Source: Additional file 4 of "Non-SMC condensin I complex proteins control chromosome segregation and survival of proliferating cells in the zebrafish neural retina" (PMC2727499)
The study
The authors identify the gene affected in a zebrafish mutant with small eyes and head as cap-g, which encodes a subunit of the condensin I complex, and test what this complex does in dividing cells and in the developing retina.

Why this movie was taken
It is the wild-type reference for live imaging of cell division, to be compared with a matching movie of a cap-g mutant. It shows progenitor cells in the ventricular zone of the neural tube (hindbrain level, according to the text) in a living wild-type embryo at 32 hours post fertilization, embedded in agarose with tricaine to reduce movement. The Tg[H2A::GFP] transgene labels histone 2A, so the single grey channel shows nuclei and chromosomes. Single panel, confocal, 40× magnification, 36 frames. The caption gives a 15 min interval; the methods give one frame per 30 or 60 s, which does not match exactly, so the frame interval is uncertain. No clock or scale bar is seen in the first and last frames.

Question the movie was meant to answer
How do the chromosomes of dividing progenitors look and move over time in a wild-type embryo, and how long do the stages of division take?

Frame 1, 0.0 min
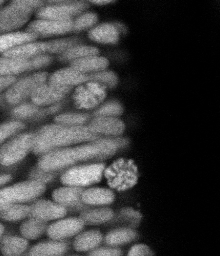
The hindbrain neuroepithelium is a pseudostratified sheet in which each progenitor spans from the basal side to the fluid-filled ventricle, the dark space beside the tissue. H2A::GFP marks only chromatin, so membranes, spindles and nuclear envelopes go unseen. In such epithelia, nuclei generally move toward the ventricle in G2, divide at the apical surface, and move basally again afterwards. Most nuclei here are in interphase: smooth, evenly labelled, packed side by side and stretched along the apicobasal axis, as expected of crowded, slender cells.

Two progenitors are entering mitosis. Their nuclei have rounded up and their chromatin has resolved into thick threads separated by dark gaps, which fits mid-to-late prophase. One lies directly at the ventricular surface with crisply separated threads; the other sits slightly deeper, with coarser, less distinct clumps, so it may be further along, close to envelope breakdown, or simply less well in focus. Neither has formed a metaphase plate.

The movie sets the wild-type standard for how chromosomes compact, align and separate, and for how long each stage lasts. In human cells, condensin II is already on chromosomes in the prophase nucleus, whereas condensin I is mostly cytoplasmic until envelope breakdown and then loads in prometaphase and again in early anaphase (PMC6028534), so the coming steps are probably the most informative for cap-g. Absolute durations remain tentative because the frame interval is uncertain.

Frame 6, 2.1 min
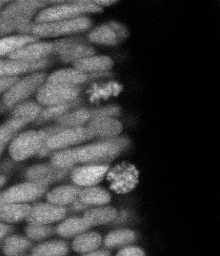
The deeper of the two progenitors has gone through prometaphase. Its round chromatin outline broke up almost at once, so the nuclear envelope probably opened at the start of this interval, giving spindle microtubules access to the kinetochores. The chromosomes then gathered steadily into a narrow, ragged band, with arms still projecting from its sides, so congression is well advanced but not finished. The chromosomes also shifted toward the ventricle by nearly half a nuclear diameter as they gathered, while the tissue edge beside them stayed put, which fits late apical movement of this cell's chromosomes before division. The forming plate lies roughly along the apicobasal axis; if it holds, the spindle runs parallel to the ventricular surface and the daughters would separate side by side.

The progenitor at the surface remains in prophase, its threads still filling a round territory, so it has probably kept its envelope. Reaching the surface, then, does not by itself set the moment of prometaphase entry.

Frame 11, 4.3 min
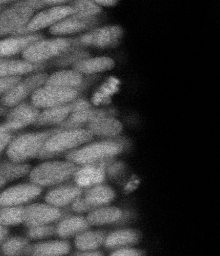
The first progenitor has finished congression and now holds a compact metaphase plate. Its projecting arms have largely been drawn in, which fits paired kinetochores balanced between the spindle poles, and the sisters have not separated. The plate has turned from about 15° to about 45° off the apicobasal axis, briefly looking broader on the way, so the spindle is probably rotating partly out of the focal plane, as seen in other vertebrate neuroepithelia. The side-by-side division predicted earlier is therefore not settled.

The surface progenitor has now left prophase. Its round chromatin territory held until about 3 min, then lost its outline within a frame or two, as expected of envelope breakdown. Only a small chromosome cluster remains sharp at the ventricular side; the rest has probably moved out of focus, helped by some focal drift, so its plate cannot be judged. A dim, smooth patch remains on the basal side of its former territory and could be out-of-focus chromosomes of the same cell or a neighbour's nucleus.

Near the ventricle, another nucleus has become mottled, possibly early prophase.

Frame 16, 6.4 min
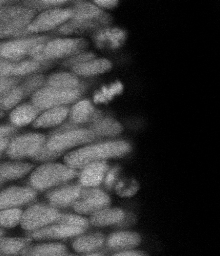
The first progenitor is still in metaphase, with its sisters joined, while its spindle keeps turning. The plate swung to about 60° off the apicobasal axis at 5.6 min, then back to about 30°. It looked broad and forked on the way and narrow again within one frame, which fits a tilted plate returning edge-on better than chromosomes leaving it. Division orientation thus remains open.

The mottled nucleus near the ventricle has entered prometaphase. It was probably later than the early prophase suggested before: by 5.1 min it was notched on one side, then lost its smooth outline and shortened into a rounded chromosome clump at the apical surface. The notch probably marks where spindle microtubules pushed in around envelope breakdown.

The surface progenitor's remaining chromosome cluster has opened into a ring around a dark centre. This could be a prometaphase rosette or forming plate seen partly end-on, with the spindle in the hollow, or one anaphase set seen end-on. The dim patch on its basal side has meanwhile sharpened into a bright chromatin bar, which could be the other half of the same division or belong to a neighbour.

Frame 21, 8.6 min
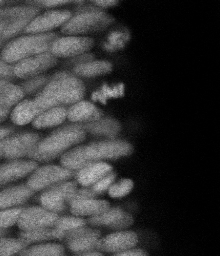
The surface progenitor may already have separated its chromosomes and be rebuilding two nuclei, but this rests on appearance alone. Its hollow ring filled in step by step, becoming a cup by about 8 min and then a smooth, compact bean with no projecting arms. The neighbouring chromatin bar became a similar smooth oval, parallel to it with a dark gap between them. This fits telophase sisters seen at different tilts, with the ring having been an anaphase set whose hollow closed as the nucleus re-formed. No plate or anaphase was caught in this plane, and the time since envelope breakdown is short. The pair could therefore also be the products of another cell's division drifting into focus, because the tissue shifts steadily through the optical plane.

The first progenitor is still in metaphase. Its plate swung back toward the apicobasal axis by 7.7 min, then looked more knobbed, with short projections on both sides but no continuous gap. A tilting plate explains this as well as imminent anaphase.

The third progenitor remains in prometaphase or has a plate seen end-on: its chromosomes formed a rosette around 7 min, then an irregular cluster, without an edge-on plate.

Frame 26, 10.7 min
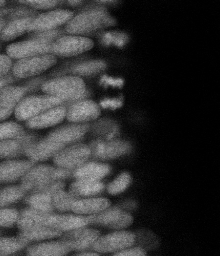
The first progenitor has entered anaphase, giving the movie's first clear view of sister separation. Its plate widened by 9.4 min and split lengthwise by 9.9 min, which fits separase cutting the cohesin that holds sisters together. At 10.3 min chromatin still linked the two sets at their edges, probably trailing chromosome arms; by 10.7 min the gap was clear, with no lagging chromosomes or bridges in this plane. Anaphase onset came about 9 min after envelope breakdown, on the nominal clock. That on-time onset may be the key comparison for cap-g: in mouse neural stem cells, losing condensin I alone delays prometaphase and metaphase, whereas bridges follow loss of condensin II or of both complexes (PMC4256295). The clean release is a second, weaker benchmark.

Both sets lie at the ventricle and move apart along its surface, so despite the rotation the early side-by-side prediction holds.

The third progenitor's chromosomes have gathered into a knobbed, roughly apicobasal bar, probably a forming or tilted plate. Of the presumed telophase pair, the basal nucleus looks larger, as expected of decondensation; the apical one has kept its size but dimmed somewhat, so their pairing remains uncertain.

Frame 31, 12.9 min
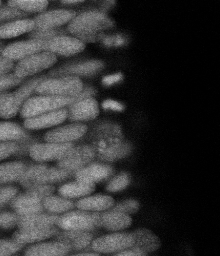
The first progenitor has finished the fast part of anaphase and is in late anaphase or early telophase. Its sister sets moved about a third farther apart by 11.6 min, then came about a tenth closer by 12.9 min, so spindle elongation has probably stopped. Their ragged edges also smoothed into short, dense bars as trailing arms were drawn in. Whether the chromatin itself is at its densest now is unclear: live imaging of cultured cells placed maximal compaction in late anaphase, but volume electron microscopy found chromosomes already expanding by then (PMC11346515). The gap stays free of lagging chromatin in this plane. The bars' ventricular ends first leaned together, then splayed apart, perhaps as cytokinesis reshaped the cell, but the membrane is unlabelled. Neither set has visibly swollen into a daughter nucleus.

The third progenitor fades to two blurred chromatin patches, probably leaving focus, so its stage is unclear. Beside the ventricle, bright foci have sharpened among two dim, overlapping nuclei, possibly a new prophase. The presumed telophase pair is still unconfirmed; its apical member stays at the surface, similar in size, but has dimmed to about the brightness of interphase nuclei, as a decondensing daughter would.

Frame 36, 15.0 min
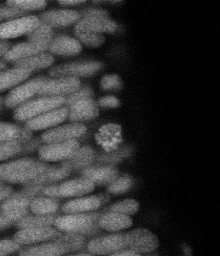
The first progenitor has moved into telophase and is starting to rebuild two nuclei. Its sister sets drew about a quarter closer by 14.1 min and then held that spacing. This fits the daughters relaxing toward each other as the spindle is dismantled and cytokinesis ends, though neither spindle nor membrane is labelled. The chromatin bars also became thicker, softer and dimmer, one of them nearly round, as expected when chromosomes begin to decondense inside new envelopes; tilting or defocus may add to this. No chromatin bridge connects them in this plane, so the clean wild-type separation lasts into telophase.

The suspected prophase beside the ventricle is confirmed as mitotic entry. Its foci grew into thick threads by 14.6 min, then a knobbed, scalloped disc of separate chromosomes. That fits late prophase or early prometaphase, just around envelope breakdown. Such rapid brightening probably also reflects the cell moving into focus, so it does not time condensation.

The third progenitor has left the plane before its anaphase could be seen.

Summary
The hindbrain neuroepithelium keeps interphase nuclei packed in slender cells, while progenitors divide at the ventricular surface. H2A::GFP shows only their chromatin; times use the nominal clock.

The best-followed progenitor was in late prophase at 0 min, and its nuclear envelope probably broke down within the first minute. Its chromosomes moved toward the ventricle, formed a ragged band by 2.1 min and a compact plate by 4.3 min. The plate rocked between about 15° and 60° off the apicobasal axis, settling near 15° before anaphase began at about 9.4–9.9 min. The sister sets were cleanly apart by 10.7 min, lying side by side along the ventricle. They were farthest apart at about 11.6 min, came about a third closer by 14.1 min and were softening and thickening into telophase nuclei at 15.0 min.

Three other progenitors give partial views. The surface cell left prophase at about 3 min, but its later telophase identity is inferred. Another entered prometaphase between 5 and 6.4 min and left focus before a visible anaphase. A fourth resolved into separate chromosomes by 15.0 min.

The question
Partly. Chromosome behaviour is clear in one cell: threads at 0.0 min, a compact plate at 4.3 min, separated sisters at 10.7 min and telophase at 15.0 min. No lagging chromosomes or persistent bridges appear in this plane, although chromatin briefly linked the sets at 10.3 min.

From probable envelope breakdown, the plate took up to 4 min, anaphase onset about 9 min and telophase about 14–15 min. The nominal clock spreads 36 frames over 15 min. At 30 or 60 s per frame, anaphase onset would fall roughly 11 or 21 min after breakdown. Zebrafish retinal progenitors averaged 28.5 min per mitosis (PMC3814721), which does not decide between these but makes the nominal clock look fast. Prophase and telophase durations are incomplete, and one fully followed cell gives no range.

For cap-g, reaching anaphase at all is the main benchmark: the authors' caption for the mutant movie reports condensing nuclei that do not progress to anaphase, and condensin I loss slows mitosis in mouse neural stem cells (PMC4256295).

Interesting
1. The first progenitor's plate rocked through metaphase yet ended in a side-by-side division. Its spindle may be searching for, or held by, cortical cues. Rotation is likely, but tilting out of plane blurs its path. Z-stacks with labelled centrosomes and membranes, plus disruption of LGN/NuMA, would test this.

2. The same cell's chromosomes moved nearly half a nuclear diameter apically during prometaphase while the tissue edge stayed still, so apical movement seems to continue after envelope breakdown. Cell rounding could pull them there. In the zebrafish retina, apical migration before mitosis needs actomyosin (PMC2791877). Confidence is moderate, because this is one cell in one plane. Membrane and envelope markers, with actomyosin inhibition, would separate these causes.

3. If the surface progenitor's ring at 6.4 min was already an anaphase set, that cell took only about 3–4 min from envelope breakdown, against 9 min. Mitotic length may vary with checkpoint satisfaction, but confidence is low: a different cell drifting into focus is at least as likely. The apical nucleus did dim to interphase brightness by the end, as a daughter would, but that does not say whose daughter it is. Sparse photoconverted nuclei tracked in 3D would resolve the pairing, and checkpoint inhibition would test the variation.

